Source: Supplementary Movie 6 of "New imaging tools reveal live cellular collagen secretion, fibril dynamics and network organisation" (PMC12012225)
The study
The authors tag the type I collagen chain Col1α2 with the fluorescent protein mNeonGreen (mNG-Col1α2) and film it in living cultured human cells, both inside the cells and after it has been deposited outside them.

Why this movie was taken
It is a high-speed close-up of a single collagen-containing carrier (vesicle) in an HT1080 fibrosarcoma cell transfected with mNG-Col1α2; no drug treatment is stated. It was filmed by ring TIRF, which excites only a layer less than 200 nm deep at the glass, so signal comes from at or near the lower plasma membrane. Single panel, one channel. The black-blue-cyan-white colours appear to be an intensity scale for mNG-Col1α2 (white brightest), though no colour key is given. Images were acquired every 10 ms (100 per second). The file has 601 frames, many of them repeats, so frame number may not convert directly to time. No clock or scale bar is visible in the frames checked.

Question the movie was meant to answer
How do the position, shape and brightness of a single collagen carrier's signal near the plasma membrane behave over time?

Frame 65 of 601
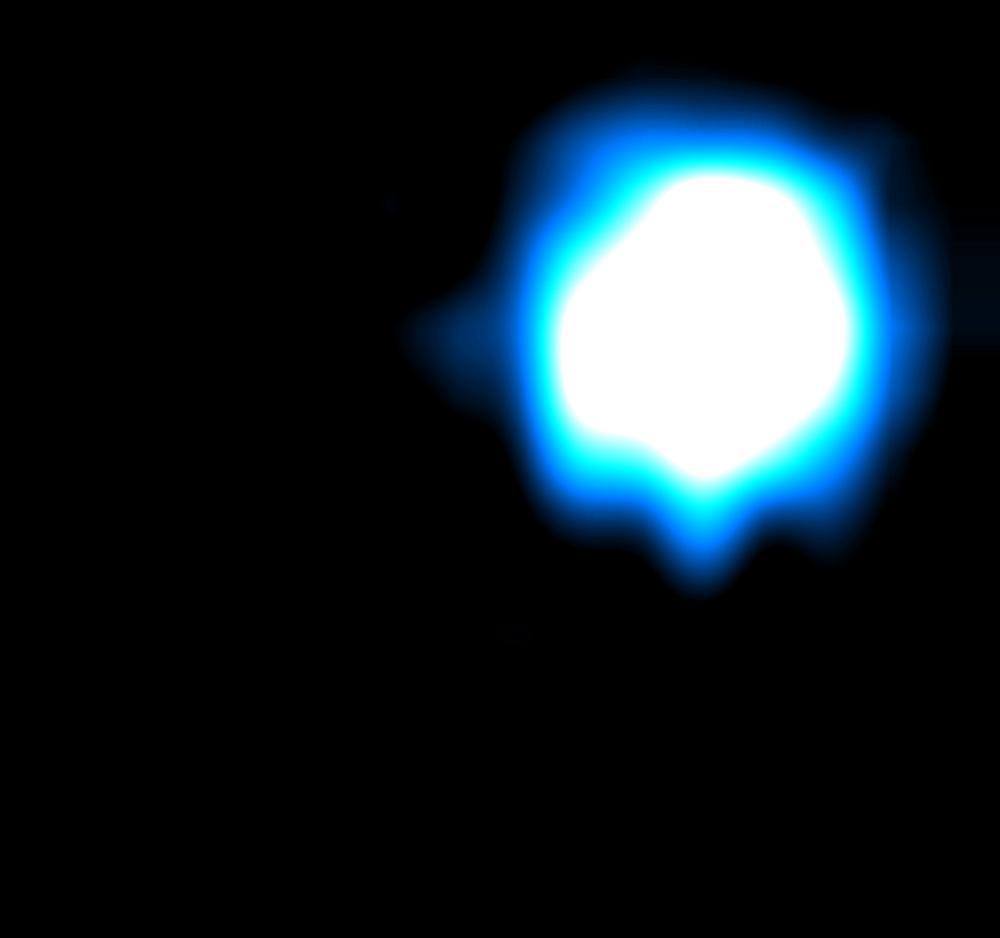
A fibrosarcoma cell brings a collagen carrier into a patch of lower membrane that had shown almost no tagged collagen. In collagen-secreting cells, two α1 chains and one α2 chain normally fold in the endoplasmic reticulum into a stiff procollagen rod about 300 nm long. The rod passes through the Golgi and leaves in membrane-bound carriers that motors move along the cytoskeleton. Carriers that dock and fuse release procollagen, whose propeptides are trimmed before it assembles into fibrils. The tag reports the α2 chain, not whether it has joined a triple helix.

After a faint trace at the edge of the imaged area around frame 55, one mNG-Col1α2 carrier appears there with a saturated core by frame 57, then moves inward. Its steps are roughly one-seventh to one-fifth of its visible width until a last leap of about half a width brings it fully into view. It most likely slid in sideways, already close to the glass, though the sudden first brightening could include a drop into the illuminated layer.

Its cargo is one compact, roughly round spot. Docking or fusion cannot be judged yet: fusion should bring a sideways spread, perhaps with a flash, whereas withdrawal should dim the spot in place. The faint extension on one side and the small lobes may be uneven cargo or a membrane protrusion, but blur and noise could equally produce them.

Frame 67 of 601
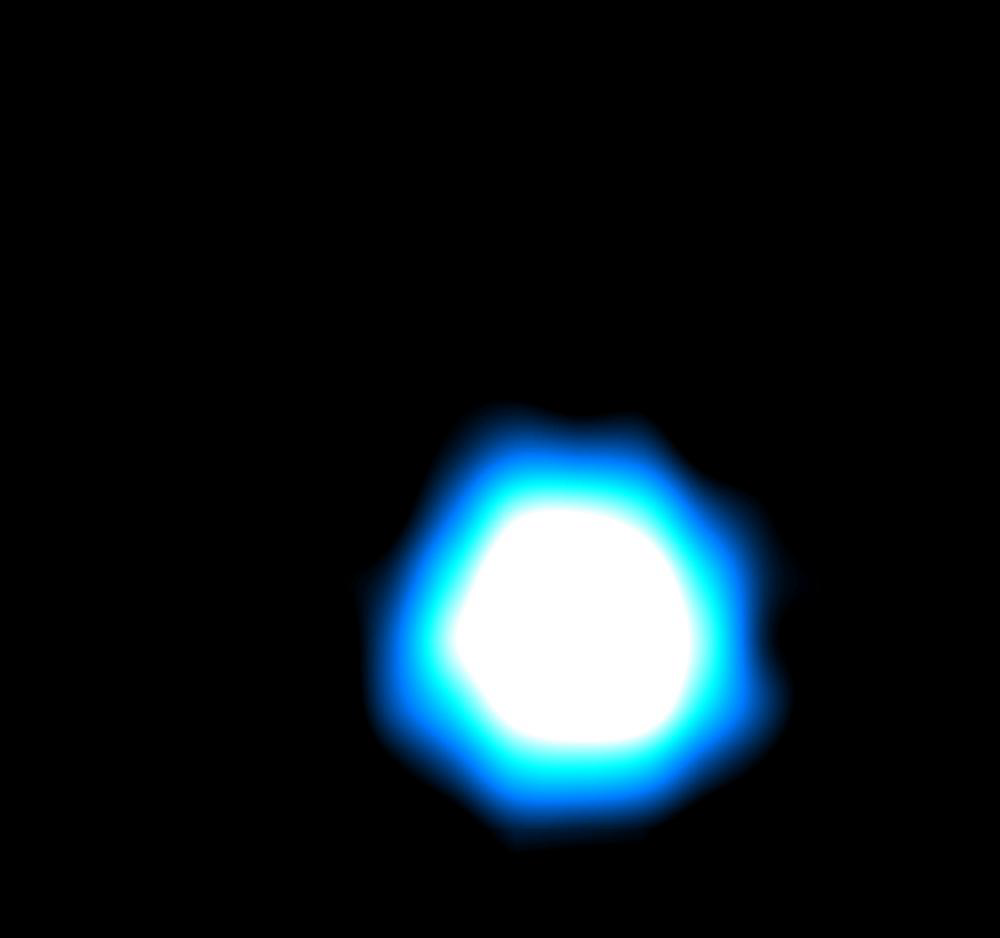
The carrier continues its inward run with its largest leap so far: its tagged collagen shifts by about three-quarters of the spot's visible width between successive images, leaving no detectable signal behind. The cargo still forms one compact spot, with no spreading cloud, so this looks like displacement of an intact carrier rather than fusion and release. A different carrier appearing as the first vanished is possible but less likely, because the leap carries on in roughly the direction of the previous one.

Motor-driven secretory carriers in HeLa cells average about 1.2–1.7 µm/s (PMC7710357), which would cover only some 10–35 nm in 10–20 ms. If the spot is a few hundred nanometres wide, this step is probably too fast for a motor alone. Release from a stretched tether, a jostle from the cytoskeleton, or free diffusion between supports could produce it; uncertain timing and the missing scale prevent a speed estimate, and stage movement is also possible.

The saturated core is about 30% smaller, perhaps from slight withdrawal from the glass or blur from the rapid motion, though noise could do this. The earlier side extension and lobes did not travel with the carrier, which favours blur and noise over a stable protrusion.

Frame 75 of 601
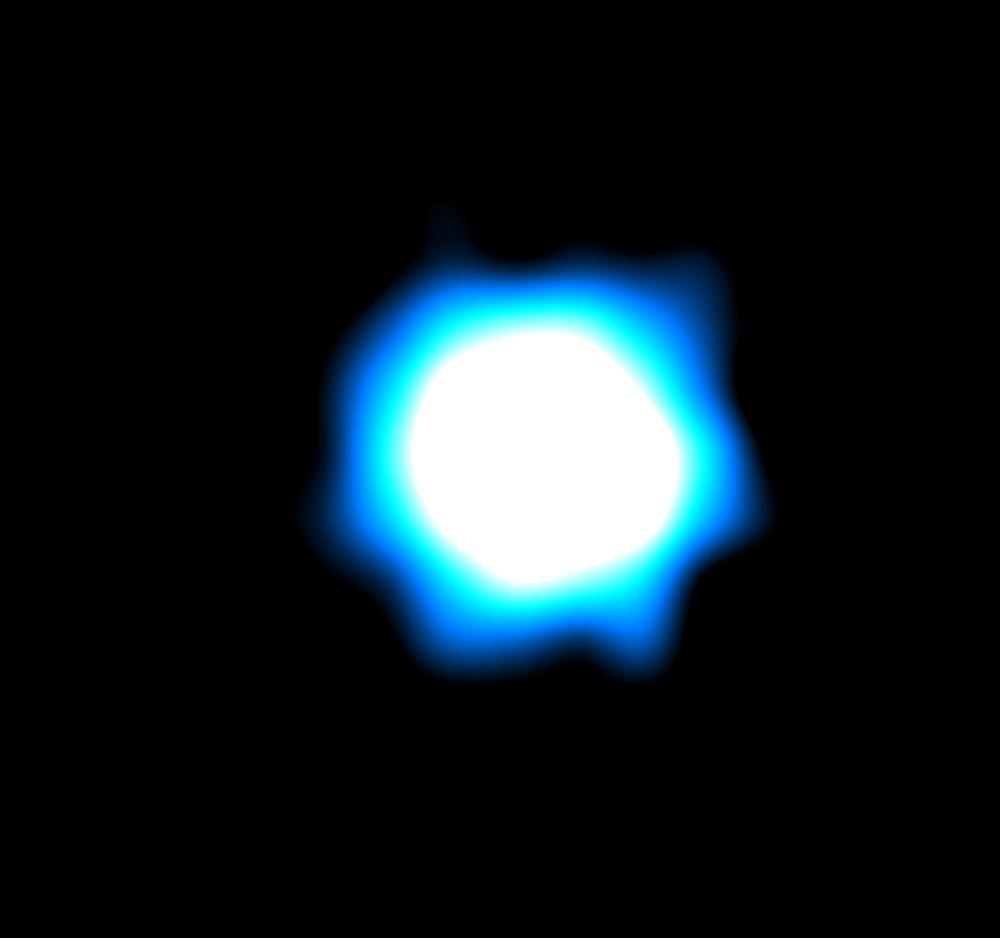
The collagen carrier ends its inward run and recoils. It first moves on sideways, then turns and travels back almost exactly against the line of its last great leap, recovering nearly two-thirds of that distance. Most of the return comes in one jump, after which it slows. Its net shift is about two-fifths of its visible width, well short of the path it took.

An overshoot followed by return favours a carrier held by a loose, elastic tether or turned back by a yielding barrier such as cortical actin, with thermal motion adding jitter. If the spot is a few hundred nanometres wide and the images are 10 ms apart, the larger steps are probably too big for a motor moving at 1–2 µm/s. Smooth stage drift fits the turn poorly; vibration is not excluded.

The cargo stays compact and bright, with no cloud spreading from it, so nothing indicates release. The saturated core regained most of its size almost at once, so its earlier shrinkage was probably flicker, motion blur or slight bobbing, not lasting withdrawal.

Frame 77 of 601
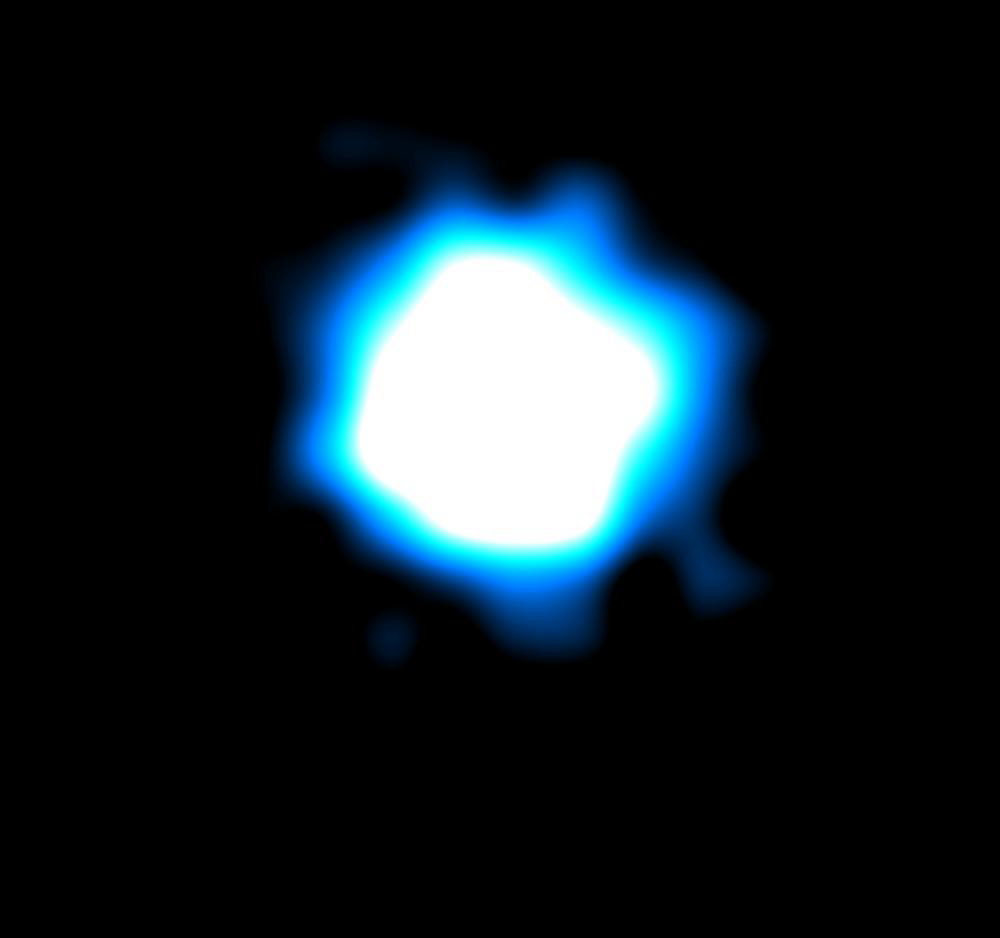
The collagen carrier takes another abrupt sideways hop, by roughly one-sixth of its visible width, and its tagged cargo moves as a unit. The whole displacement occurs between two successive frames. The next frame looks essentially identical and may be a repeat, so it does not show that the carrier paused. A small, sudden step again suits a loosely confined carrier being jostled, although a brief motor tug or vibration could also produce it.

The saturated core is also somewhat broader and more angular. The carrier may have dipped slightly toward the glass, where excitation rises steeply over tens of nanometres, or its cargo may have turned. One image cannot separate either from the flicker seen earlier.

Faint wisps and a detached speck now appear around the carrier, but they are very dim and the core has not lost signal. They are more likely noise than escaping procollagen; fusion would be better supported if the fringe kept spreading while the core faded.

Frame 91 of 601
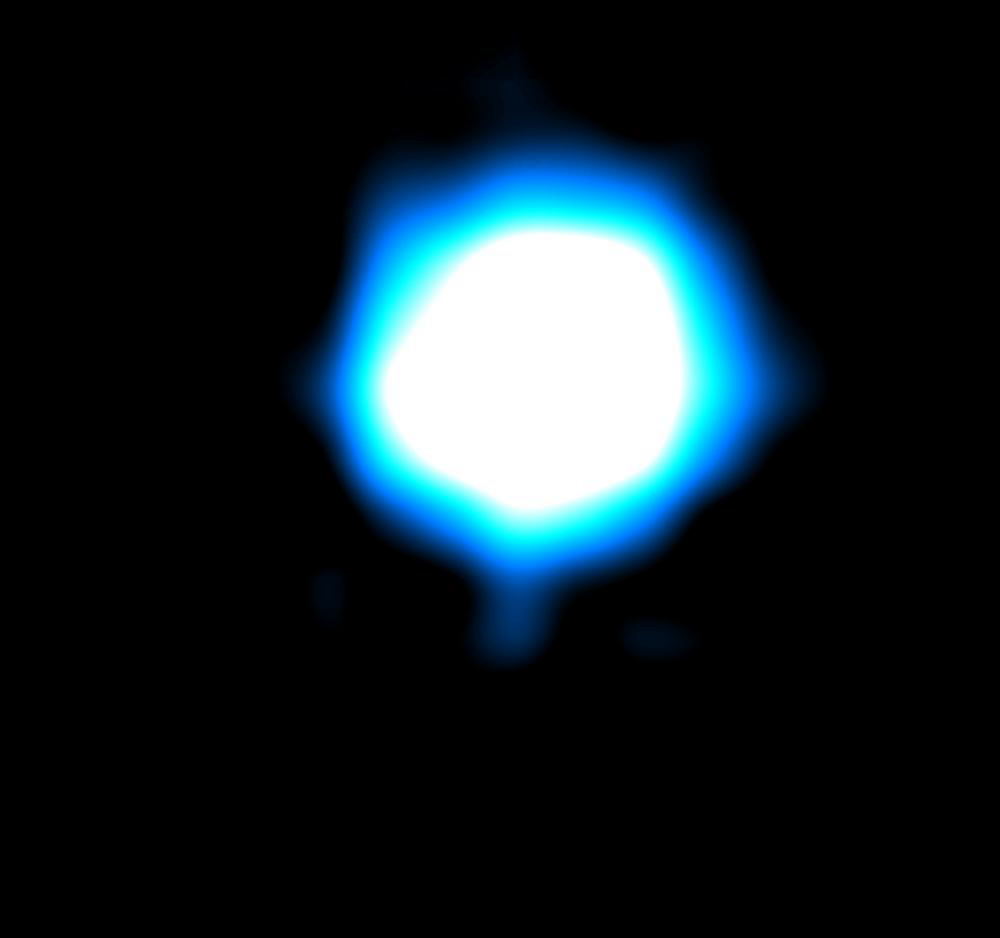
The collagen carrier stays corralled near the lower plasma membrane, making small moves that partly undo one another. It retreats slightly to one side, reverses past where it began, then edges onward at an angle, ending only about one-tenth of its visible width from its start. This backtracking, with smaller steps than before, suits loose confinement better than a steady motor run. Cortical actin around the carrier or a flexible tether to the membrane could probably produce it, but neither is labelled, and vibration remains possible.

The mNG-Col1α2 cargo remains compact. Its saturated core shrinks a little and recovers, with no lasting loss, so the carrier shows no sustained withdrawal or discharge. The earlier fringe did not keep spreading: its wisps vanished and different ones appeared, including the narrow projection now visible. That strengthens the case for noise over escaping procollagen. The core's outline also changes from image to image, weakening my suggestion that its angular shape reflected turning cargo.

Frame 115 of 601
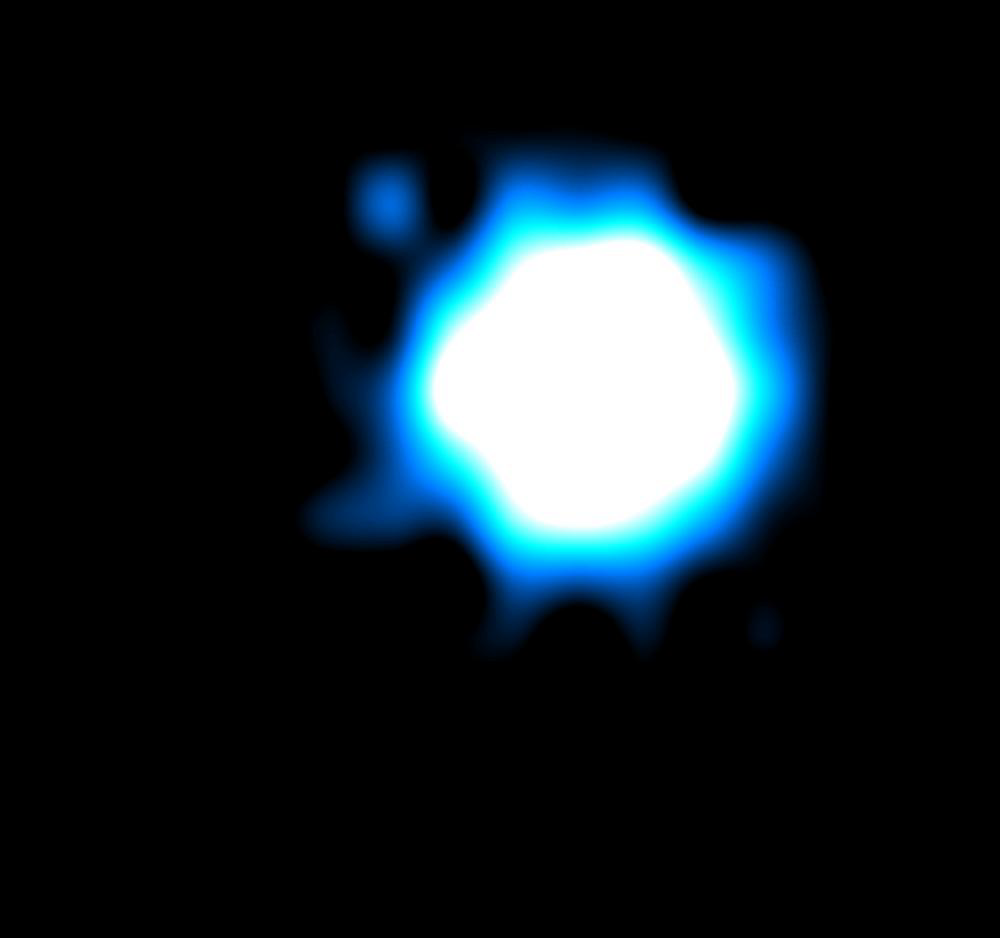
The collagen carrier rocks back and forth within a small area, mostly along one axis. It moves out and returns several times, with single excursions up to roughly one-twelfth of its visible width, and its motion across that axis is smaller. Its last step lies along the same axis and is no larger than two earlier ones, so the net shift of about one-tenth of its width looks like the far end of another swing. A carrier caged by cortical actin or held by a flexible tether would probably move like this; a brief motor tug cannot be excluded. Nothing here shows escape or directed transport.

The mNG-Col1α2 core narrows slightly, then regains its size, so there is no sustained withdrawal or discharge, although saturation could hide a modest loss. The fringe is now more ragged, and a brighter detached speck lies on the side the carrier moved away from. Earlier specks and wisps did not persist, so noise remains likelier than shed cargo; a lasting speck would challenge that.

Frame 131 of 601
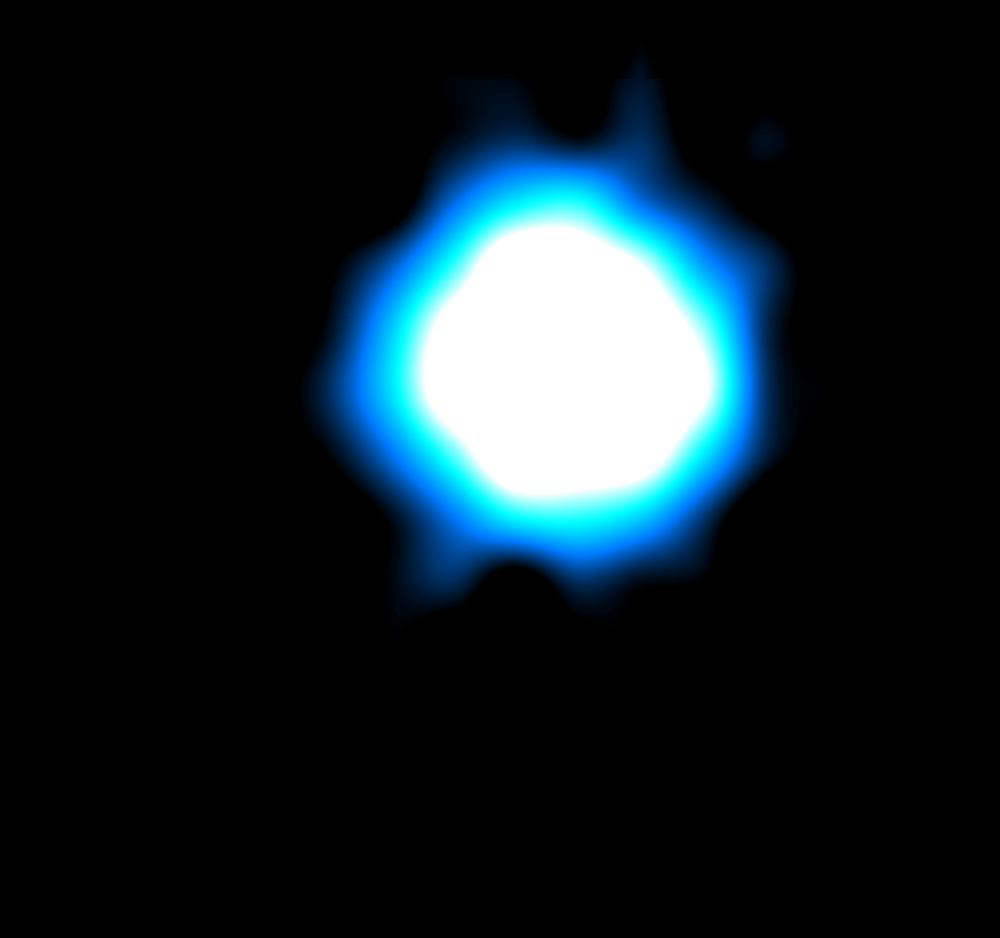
The collagen carrier drifts back toward the side it had just stepped away from, so that step did not start a transport run. It slides sideways, wavers over the same ground, then makes a small move at roughly a right angle, ending less than one-tenth of its visible width from where it began. This partial return fits a carrier held by an elastic tether or a cage near the lower plasma membrane, probably involving cortical actin, better than one hauled steadily by a motor. Some of the smallest shifts may be only localisation noise.

The mNG-Col1α2 cargo stays compact. Its saturated core ends slightly smaller, but within its usual flicker, so neither withdrawal nor fusion is supported. The detached speck failed the persistence test: it was soon gone, and other faint specks came and went on different sides, as noise would, rather than spreading like released procollagen. The core was briefly notched, then almost round, so its outline still reveals no stable cargo shape.

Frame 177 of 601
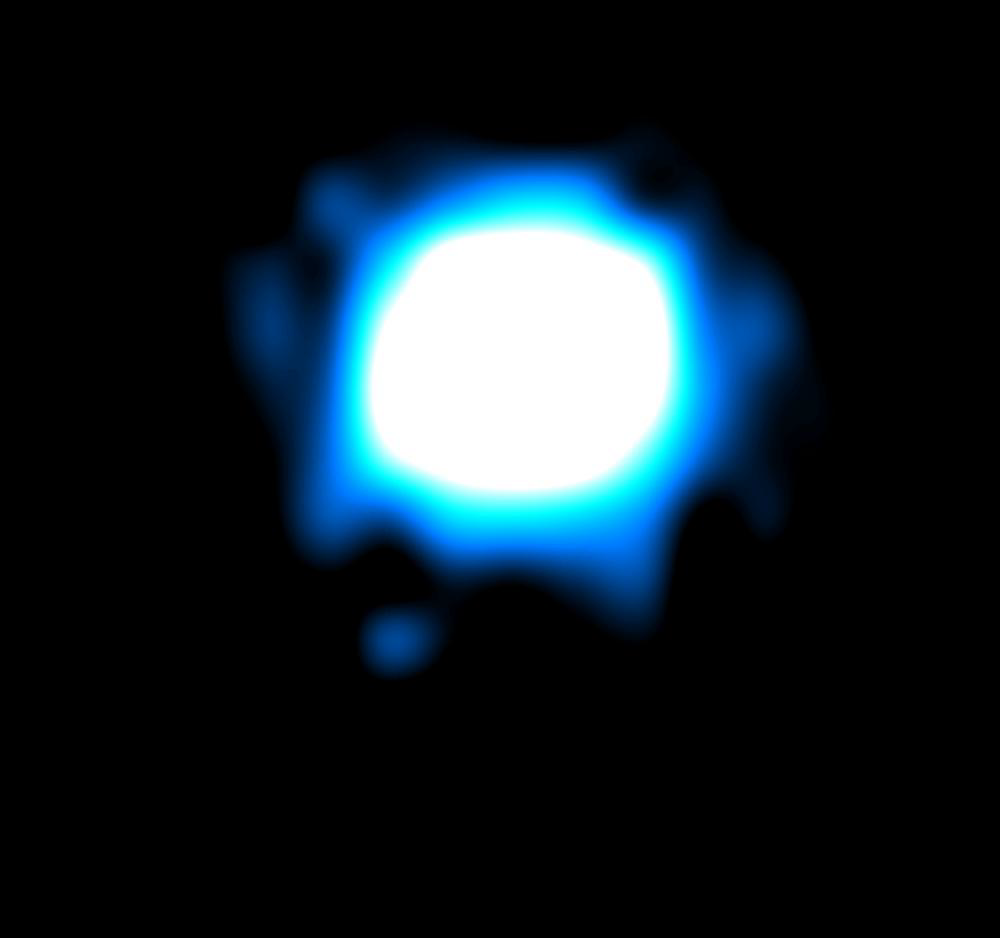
The collagen carrier remains caged near the lower plasma membrane, shuttling back and forth along one main axis in steps of up to about one-twelfth of its visible width. Most steps are undone within an image or two. The last hop is no larger than an earlier one, but it leaves the carrier about one-tenth of its width from where it began. Repeated reversals suit an elastic tether or a shifting gap in cortical actin better than continuous motor hauling, though a brief tug could produce the final move.

The mNG-Col1α2 core loses about a fifth of its area in a single image at frame 151, then regains most of it by the next and all by about 155. The rim shrinks far less. This quick reversal rules out lasting cargo loss and suggests a brief bob away from the glass or a noise dip. The core's outline otherwise varies at nearly constant area. Dim patches surround it on several sides at the end, with one detached speck. Release could scatter procollagen this way, but the core has not faded. Noise or a broken diffraction ring is likelier, unless the patches persist and spread outward.

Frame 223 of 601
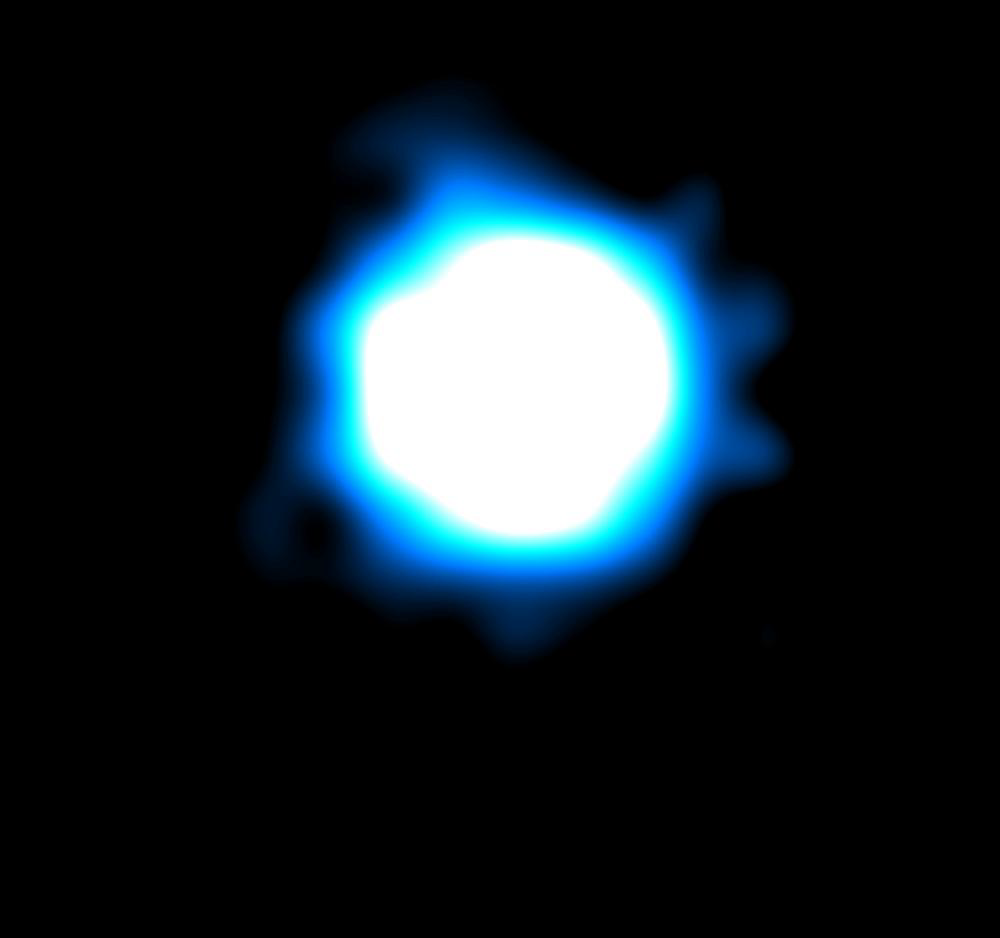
The collagen carrier keeps returning to places it has already visited, as expected if it is confined beside the lower plasma membrane. It slips sideways, goes back almost to its starting level, then slips the same way again and stays near that second position, while wavering slightly at right angles. Its net shift is only about one-fifteenth of its visible width. An elastic tether or a compliant pocket, perhaps in cortical actin, would give repeated returns like these. A motor hauling the carrier steadily would not, although uneven outlines make the smallest shifts uncertain.

The dim patches and detached speck did not persist or spread: they gave way to short-lived fringes on other sides, which weakens the case for scattered procollagen. The mNG-Col1α2 core narrows and becomes notched midway, then recovers and ends slightly larger than it began. The carrier therefore shows no lasting withdrawal or discharge; the small gain is within earlier flicker and does not establish movement toward the glass.

